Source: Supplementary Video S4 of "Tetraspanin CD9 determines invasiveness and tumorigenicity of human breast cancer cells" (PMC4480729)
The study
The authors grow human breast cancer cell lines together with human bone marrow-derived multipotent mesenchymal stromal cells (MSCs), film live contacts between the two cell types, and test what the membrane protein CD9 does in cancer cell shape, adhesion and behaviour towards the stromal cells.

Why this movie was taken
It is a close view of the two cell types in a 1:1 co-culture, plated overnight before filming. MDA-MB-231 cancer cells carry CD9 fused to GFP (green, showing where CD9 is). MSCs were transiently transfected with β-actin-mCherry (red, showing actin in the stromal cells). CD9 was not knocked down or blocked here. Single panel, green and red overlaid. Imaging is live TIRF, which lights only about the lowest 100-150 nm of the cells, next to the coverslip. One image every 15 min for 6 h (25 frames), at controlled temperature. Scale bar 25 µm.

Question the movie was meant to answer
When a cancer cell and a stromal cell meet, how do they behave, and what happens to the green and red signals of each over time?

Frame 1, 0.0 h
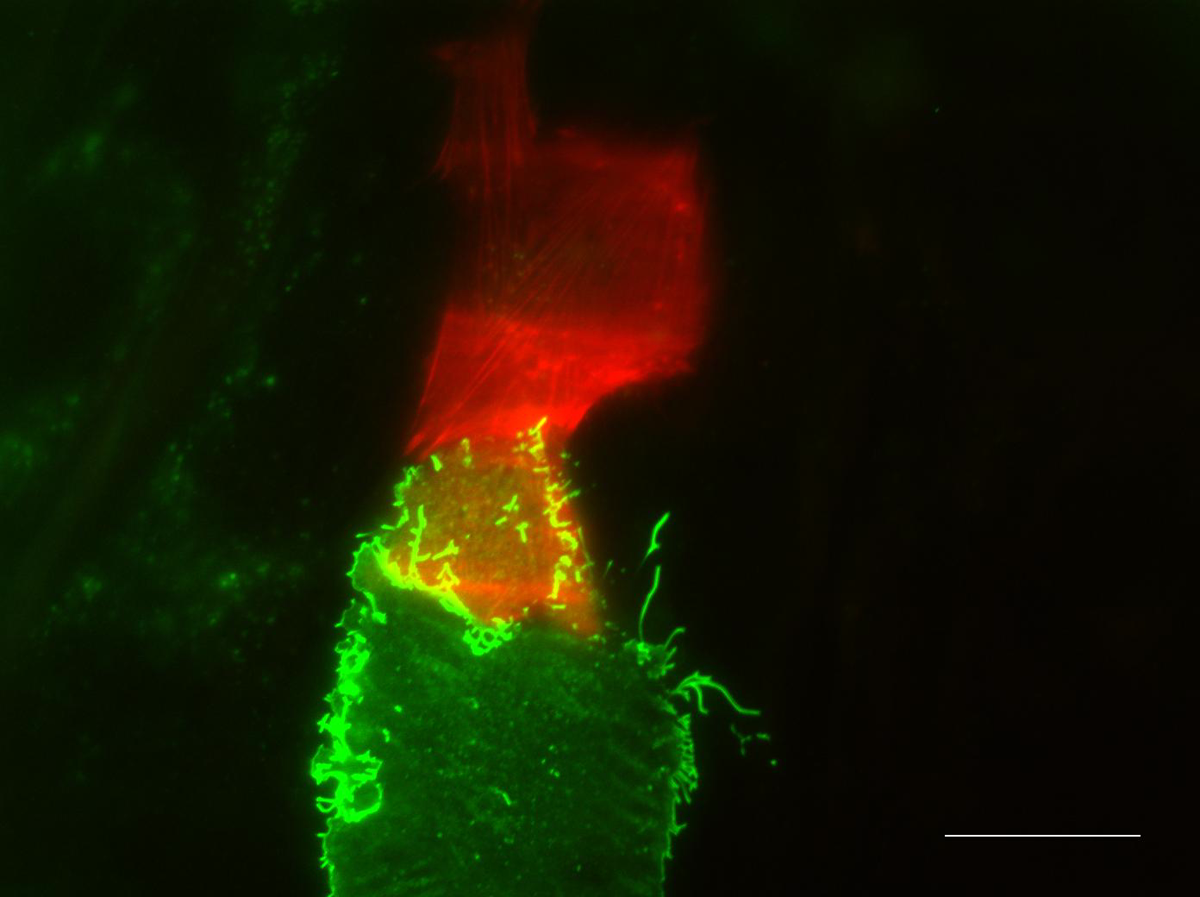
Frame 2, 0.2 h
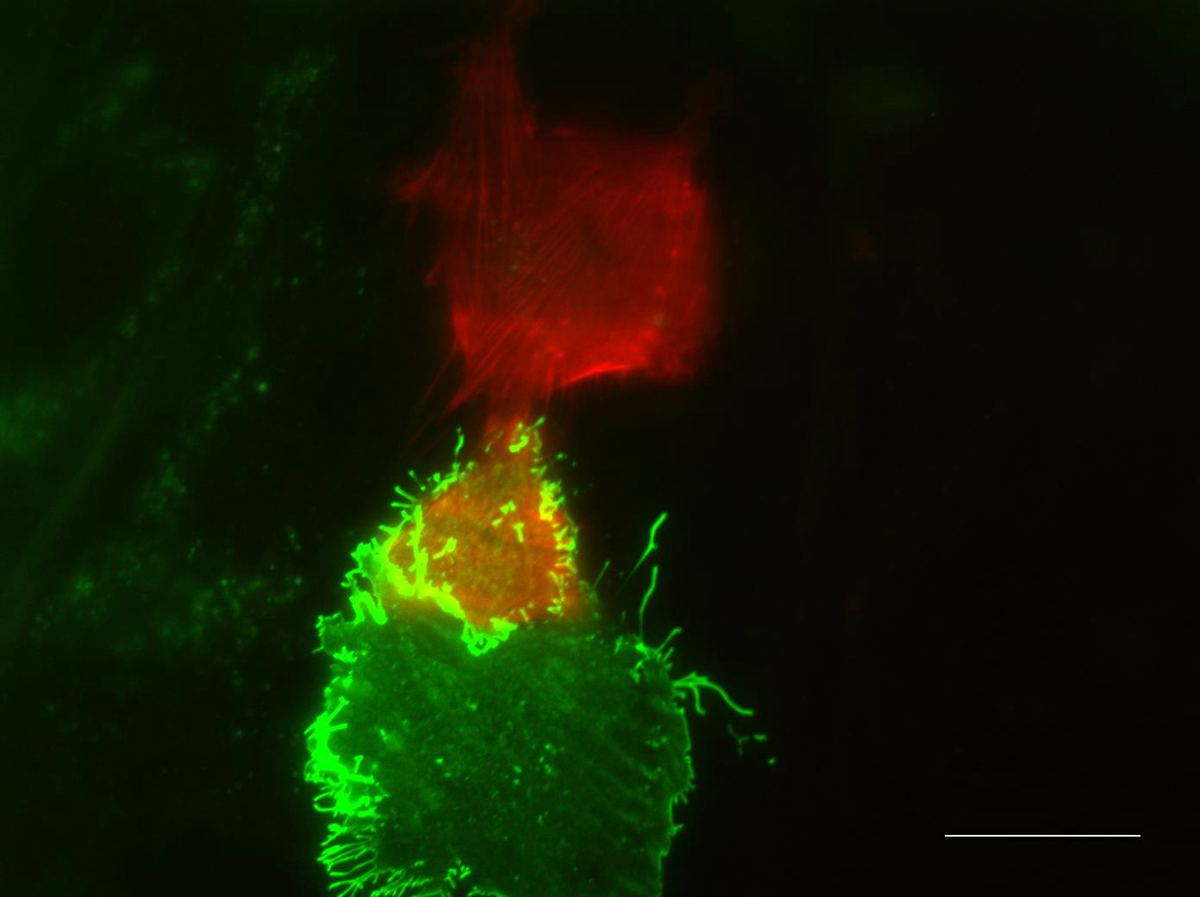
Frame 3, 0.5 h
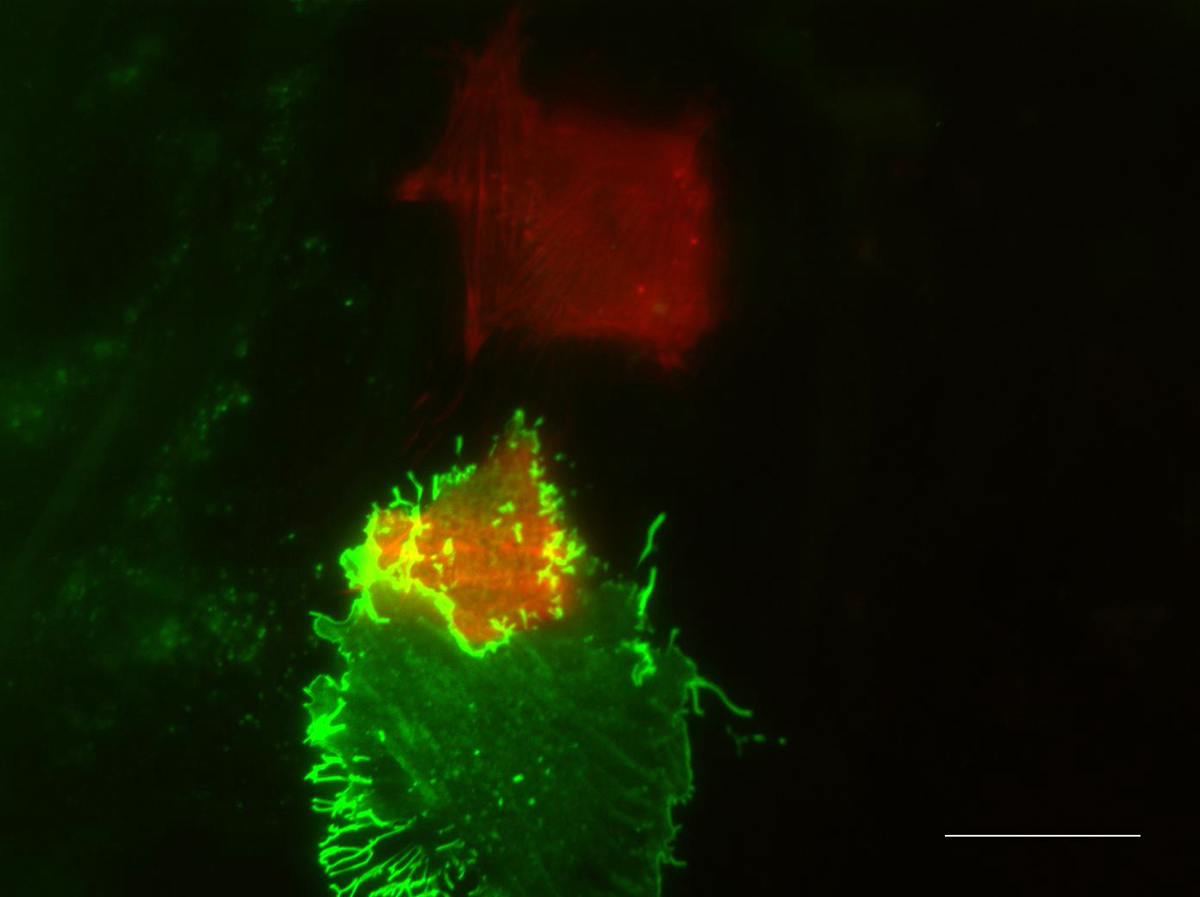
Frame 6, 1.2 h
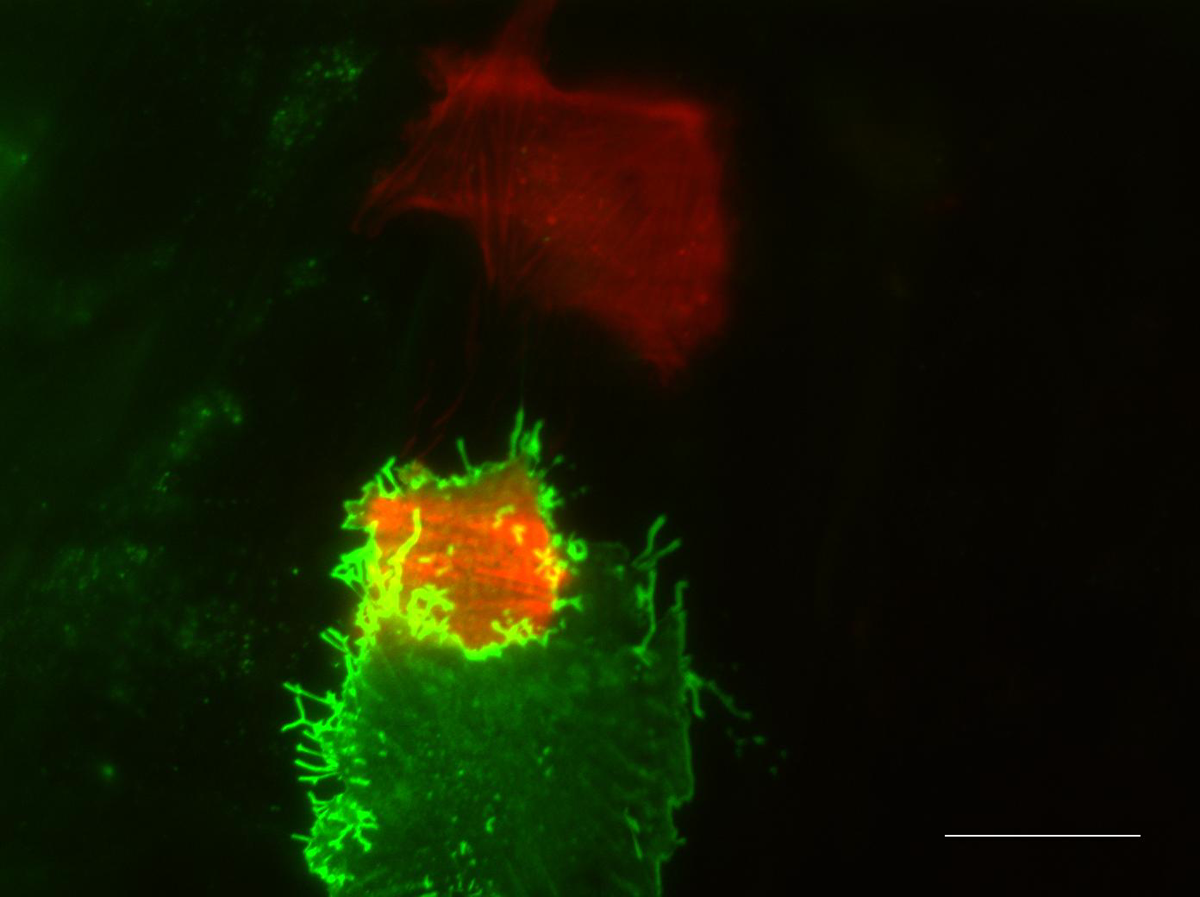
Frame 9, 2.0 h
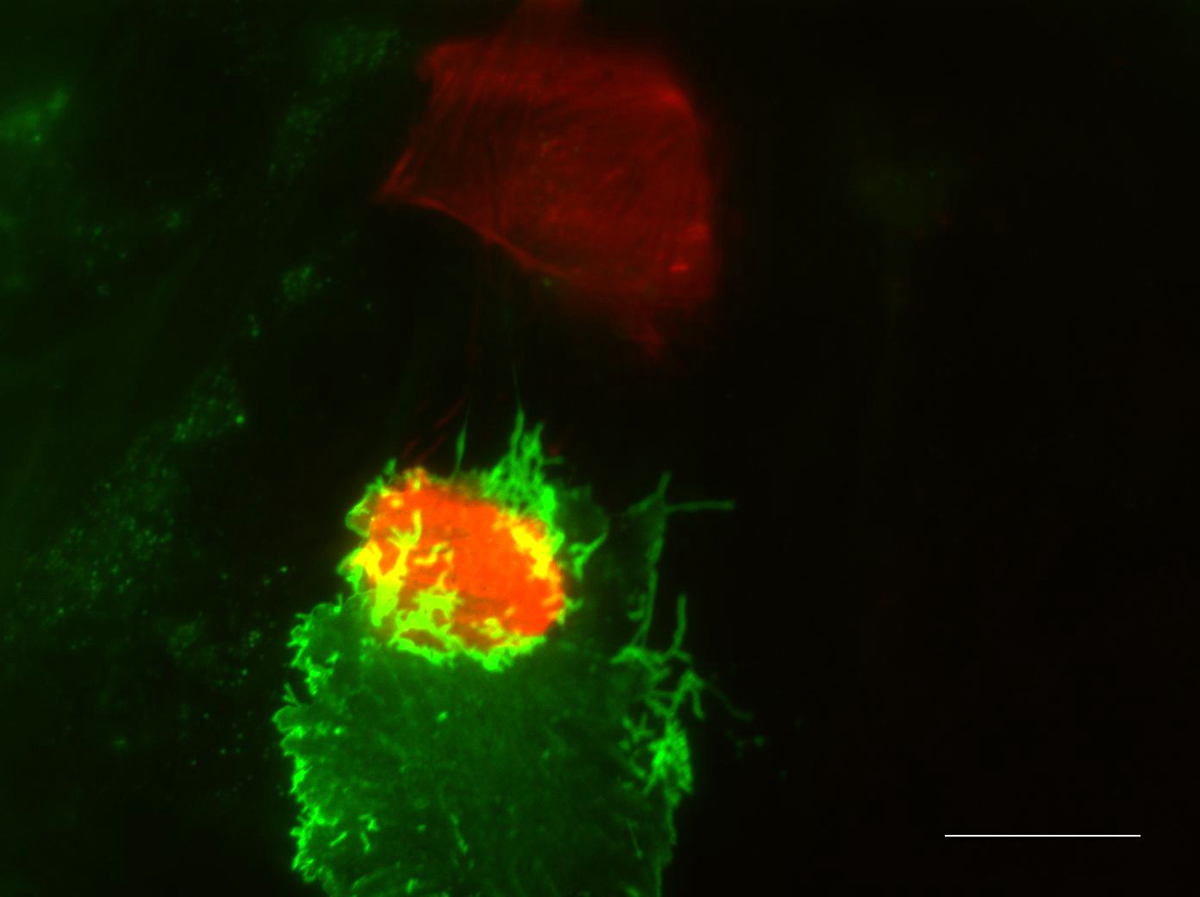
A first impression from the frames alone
A cell-sized, double-positive unit is left with the cancer cell when the MSC leaves, and stays contractile for more than 5 h. Frames: the zone carries CD9-GFP and actin-mCherry from frame 1, loses its visible MSC link by frame 3, then bundles, rounds, spreads and extends a horn until frame 25. It is roughly 25 µm across. Inference: it could be an anucleate MSC fragment captured or sleeved by cancer membrane, a partial hybrid, or a small cell already double-positive. Established: cells can exchange membrane and cytoplasm at contacts, and anucleate fragments can stay motile. If it is a captured fragment, the cancer cell would be keeping a live, contractile piece of stroma on its surface, which differs from fusion or digestion. The movie starts after the double-positive state formed, so no transfer was filmed.

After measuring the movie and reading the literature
A red-green unit stays with the cancer cell
In one movie, when a stromal cell pulls away from a breast cancer cell, a 25-micrometre unit carrying both cells' labels stays beside the cancer cell and its actin signal rises with no visible link to the stromal cell; whether it is a torn stromal piece or a small cell of its own is untested.

This is one event in one movie, and the test that would decide what it is, a nuclear stain with a z-stack, was not found in the paper and cannot be run on the film.

What is seen: a red stromal cell (MSC) meets a 25 um patch at the edge of a green cancer cell. The patch carries both labels: green is 12-23 in the MSC even at red 235, but 94 in the patch and 55 in the cancer body. The MSC retracts, the red neck breaks between 15 and 30 min, and the patch stays with the cancer cell for 5.5 h. The observation is confirmed.

After separation patch red rises 31% by frame 7 and at least 70% by frame 12 while MSC red is flat. MSC red had halved earlier, in frames 1-3, with no matching gain in the patch. So the later brightening is not visibly fed by the MSC. It could be actin gathering in an isolated piece, or expression in a unit with a nucleus; focus softens over the same frames, so a height change may contribute. Bundles are visible in frames 2-8; more than half the patch is clipped from frame 10. Contractility beyond 5 h is therefore not shown, only continuing, mostly small, shape change.

I lean to a torn MSC piece lined by cancer membrane (about 50%), because the neck and right edge join MSC and patch before the break. Against it, red steps down from 234 to 130 exactly where green begins, the patch has its own CD9 outline and a bright seam, and its red rises alone. A small double-positive cell or hybrid is the main rival (about 35%). Methods say MDA-CD9-GFP cells as well as MSCs were lipofected with mCherry-actin, and Fig. 7I shows such cells. Fig. 8E shows 2 like units without an MSC, one ending isolated and bright, so the tear is seen in 1 of 3 units. Cell stacking is not excluded either: S2 shows nuclei and glowing rounded cells.

The paper reports this event in text, Fig. 8D and Video S4 as a large MSC piece phagocytosed by the cancer cell. The nearest independent paper I opened, PMC10561721, reports MDA-MB-231 engulfing MSCs. What remains is the patch's behaviour after 30 min, in one event of unsettled identity. I score it low.

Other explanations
(1) A separate small nucleated double-positive cell (MDA-CD9-GFP cell with mCherry-actin plasmid, or an MDA-MSC hybrid) that only adhered to the MSC, about 35%. For: diffuse CD9 above the cancer body; its own CD9 outline and a bright CD9 seam like a cell border; the red step at the seam; red rising without a link; Methods: both MDA-CD9-GFP cells and MSCs were transfected with mCherry-actin by Lipofectamine, and Fig. 7I shows such MDA cells, though that does not show they were in this dish; 2 units in one Fig. 8E field although the event is put at ~1-2 per 50,000 cells. Against: the red neck and continuous edge at frames 1-2. (2) Complete phagocytosis, as the authors say, about 8%: no closure or compartment is resolved. (3) A bridge above the illuminated layer, about 7%: the MSC's red is flat while the patch rises, but the layer above is unseen. Part-artefact: focus softens during the red rise, so a change in height or illumination could add to it; flat MSC red and falling body green argue against a global change. Stacking is not excluded: nuclei and glowing rounded cells in S2 suggest deeper illumination there; S4 itself was not tested for depth.

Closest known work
PMC4480729 (source, opened in passages): the same event, read as phagocytosis; its figure of this event stops at 30 min. Nearest independent paper opened: PMC10561721 (passages): MDA-MB-231 and other breast cancer cells engulf MSCs by a phagocytosis-like mechanism and form hybrids; same cell pair, but described as engulfment giving hybrid cells, not a torn piece. PMC2597737 (passages): ovarian cancer cells capture membrane patches from stromal cells; membrane, not a 25 um actin-bearing unit. PMC6412741 (passages): rare MDA-MB-231/MSC fusion reduced by actin inhibitors; hybrids, not fragments. PMC10411354 was opened for enucleation and had no match. Abstract openings only: PMC8198754 and PMC6406489 (MDA-MB-231/MSC hybrids); PMC4552846 (cut anucleate fragments bleb); PMC12341899 (enucleated cells' locomotion). Left as new: only the patch's behaviour after 30 min (red rise without visible link, reshaping), in one event.

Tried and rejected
Green as red bleed-through: rejected for early frames, open for late clipped frames. Visible MSC feeding the patch during the rise: MSC red is flat; earlier loss of MSC red (frames 1-3) is not matched by a patch gain at that time. Nucleus as a dark disc in median-filtered green: faint round area at frame 14, not interpretable. First script failed on an import. Horn length from mask: invalid. Searches for torn cytoplasmic fragments left on cancer cells gave no close match; title/abstract search only, so weak evidence.

